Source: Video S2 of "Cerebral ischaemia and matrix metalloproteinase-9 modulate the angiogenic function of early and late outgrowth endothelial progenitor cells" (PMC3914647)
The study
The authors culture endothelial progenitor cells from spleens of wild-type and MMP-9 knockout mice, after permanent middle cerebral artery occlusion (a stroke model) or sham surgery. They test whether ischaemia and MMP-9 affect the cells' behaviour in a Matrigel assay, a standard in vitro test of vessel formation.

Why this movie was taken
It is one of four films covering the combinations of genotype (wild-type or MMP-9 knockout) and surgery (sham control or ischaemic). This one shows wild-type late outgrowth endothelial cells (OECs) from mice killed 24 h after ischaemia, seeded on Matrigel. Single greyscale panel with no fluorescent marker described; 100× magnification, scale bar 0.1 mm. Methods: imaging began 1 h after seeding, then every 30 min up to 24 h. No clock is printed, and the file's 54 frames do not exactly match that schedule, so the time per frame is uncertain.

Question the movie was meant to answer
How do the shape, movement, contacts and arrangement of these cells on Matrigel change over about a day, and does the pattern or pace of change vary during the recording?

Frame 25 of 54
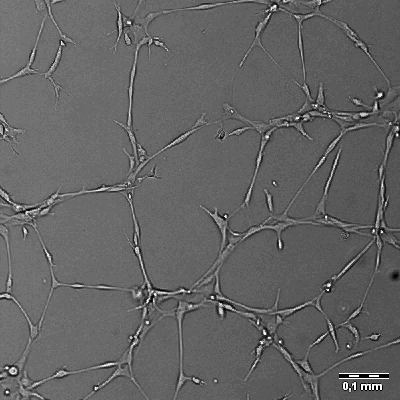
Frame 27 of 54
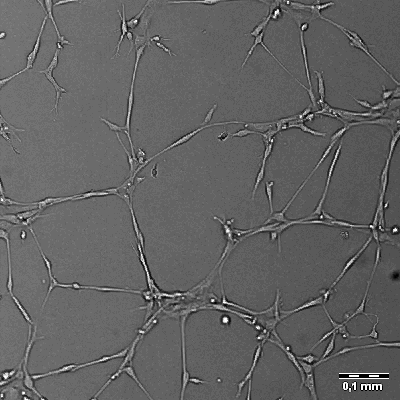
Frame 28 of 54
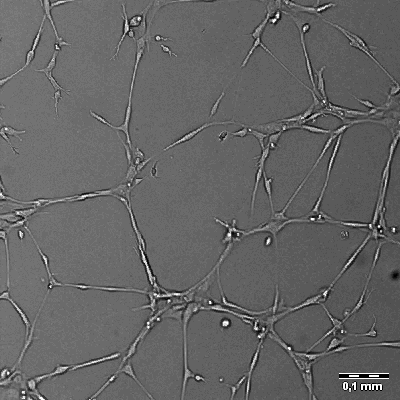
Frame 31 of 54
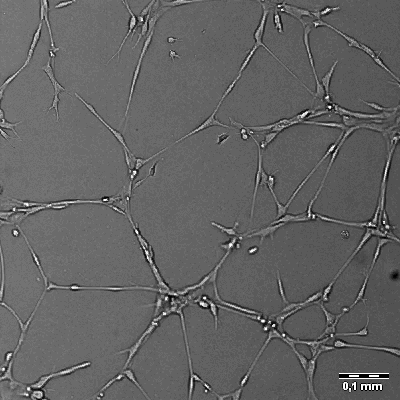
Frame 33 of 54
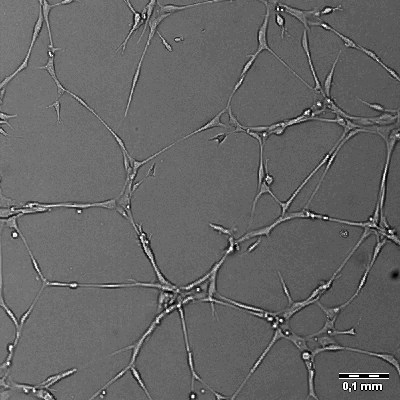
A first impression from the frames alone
Dark, nearly stationary cells outside the cords, one growing into a multi-fingered comb, may be entering the gel. Seen: from about frame 25 a small dark body sits beneath the arch. It stays within a few tens of micrometres while cords around it are rebuilt, and by frames 43-54 it has grown from a speck into a comb with several thin prongs. Two other off-cord cells also look dark or faint, unlike the bright cord cells, and stay nearly in place for many frames. Established: transmitted-light contrast can invert or dim when an object lies off the focal plane, and MMP-9 can cleave basement-membrane components. Inference: some cells may leave the surface network and push fingers into the Matrigel, a behaviour that mesh or tube counts would miss. They could instead be thin, dying or poorly adherent cells in the same plane.

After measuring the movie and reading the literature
One cord cell darkens, holds still, grows prongs
In a film of vessel-forming cells on a gel, one cell at the edge of a cord turned from bright to dark, at first held still while its neighbours moved, and then grew long branching prongs; whether it went into the gel was not measured.

Endothelial cells on Matrigel pull into cords, and assays score the mesh. The first reader saw dark, nearly stationary cells beside the cords, one growing prongs, and wondered if they enter the gel. That cannot be tested here: the film has one focal plane, no depth calibration and no marker of gel cleavage or death.

One of the three named objects shows the full pattern. The comb begins as a pale leg hanging from a cord, darkens at frames 23-24 and is a compact dark body by frame 25. It grows from about 40 to 200-290 pixels in dark area and from about 22 to 90-125 micrometres in length, although late values may include cord edge. It is among the four darkest of 76-95 patches in 30 of 30 frames. Drift and refocusing do not explain this.

Two results narrow the claim. Its stillness is exceptional only at frames 25-33, when 1 of 65 other features moved as little; later 7 of 62, 10 of 66, 24 of 70 and 9 of 60 moved less. And its contrast weakens to between -0.07 and -0.20 at frames 40-46, during growth, before darkening again.

The spindle is dark in 22 of 22 frames from 22 to 43, then turns pale, is tethered to a cord and never forms a comb. The stray is a bright pronged cell beside a tiny flickering body.

The best reading is a living cell that left the cord plane slightly and gripped the gel, about even odds; true gel entry is about one in three. A thin line opposite the comb across the cord at frames 46-53 may be a prong passing beneath, but its continuity is unresolved. A same-plane adherent cell, dark by shape, is the main rival. Death fits poorly with 29 frames of growth.

In the wild-type control, 2 of 3 candidates are dark while pronged, and the third loses its darkness as it spreads. The knockout control has many bright prongs; the knockout ischaemic film has dark spindles. These were inspected, not counted, with different contrast and one field each, so neither ischaemia nor MMP-9 can be credited.

The paper's text and Figures 3-5 do not mention such cells; Fig. S4 could not be displayed. Matrigel invasion by progenitor-derived endothelial cells is known (PMC5883600). Only the single-cell sequence is new, and it rests on one cell. A focus stack would decide.

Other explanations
1. Same-plane, tightly adherent cell, dark because of its shape, thickness or a local dip in the gel: about 0.35. For: weakening contrast as it spreads (comb f40-46, WT control cell A); relief-like optics in other films. Against: most thin spread cells here look pale, not dark. 
2. Another cell type in the spleen-derived culture: about 0.08. No markers; could coexist with other readings. 
3. Dying cell: about 0.04 for the comb; 29 frames of growth argue against it, though there is no death reporter. Quite possible for the tiny flickering stray. 
4. Focus drift or display artefact: about 0.03; dust, sharpness and neighbours argue against it. 
MMP-9 role: not supported. Prongs are common in the KO control film.

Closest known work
Nearest: PMC5883600 (opened, selected passages): endothelial colony-forming and mature endothelial cells invade Matrigel in Boyden chambers, more so under protease inhibition. Same: progenitor-derived endothelial cells can enter Matrigel. Differs: filter assay and population readout, not a single cell beside cords. 
PMC12524158 (opened, selected passages): MRC-5 lung fibroblasts form cords on Matrigel and at high density invade it, sprouting from embedded aggregates. Same: surface cords plus gel entry. Differs: fibroblasts, aggregates. 
PMC6834294 (opened, selected passages): contractile cells tear and remodel the cell-Matrigel layer; relevant to uneven gel, no matching cell in the passages read. 
PMC4263020 (opened, selected passages): confocal/DIC imaging of thin-layer tube assays; method only. 
PMC8910162 (not opened, search abstract): filopodia-rich endothelial cells in 3D scaffolds. PMC8909174: opened, no match for the words searched. 
Left as new: only a one-cell time sequence of darkening, brief arrest and prong growth in this assay; seven searches did not find it described.

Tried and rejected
Plain dark-blob and dark-area counts across movies: dominated by cord halos and by relief-like optics (WT control 17-21% dark), so rejected for comparison (a check gave no output). Field-wide polarity: 1.2% of main patches below -0.35, but also 2.7% in WT control, 1.0% in KO control and 1.2% in KO ischaemic, so dark patches as such are not special to this film; several hits are edge or flat-patch errors. Integrated brightness of the spindle changed sign erratically. Claims dropped after re-testing: that the comb stays unusually still throughout, that a prong certainly passes under the cord, and that the WT control shows the same sequence three times. The hit at (346,236) is an immobile granular body, probably debris.

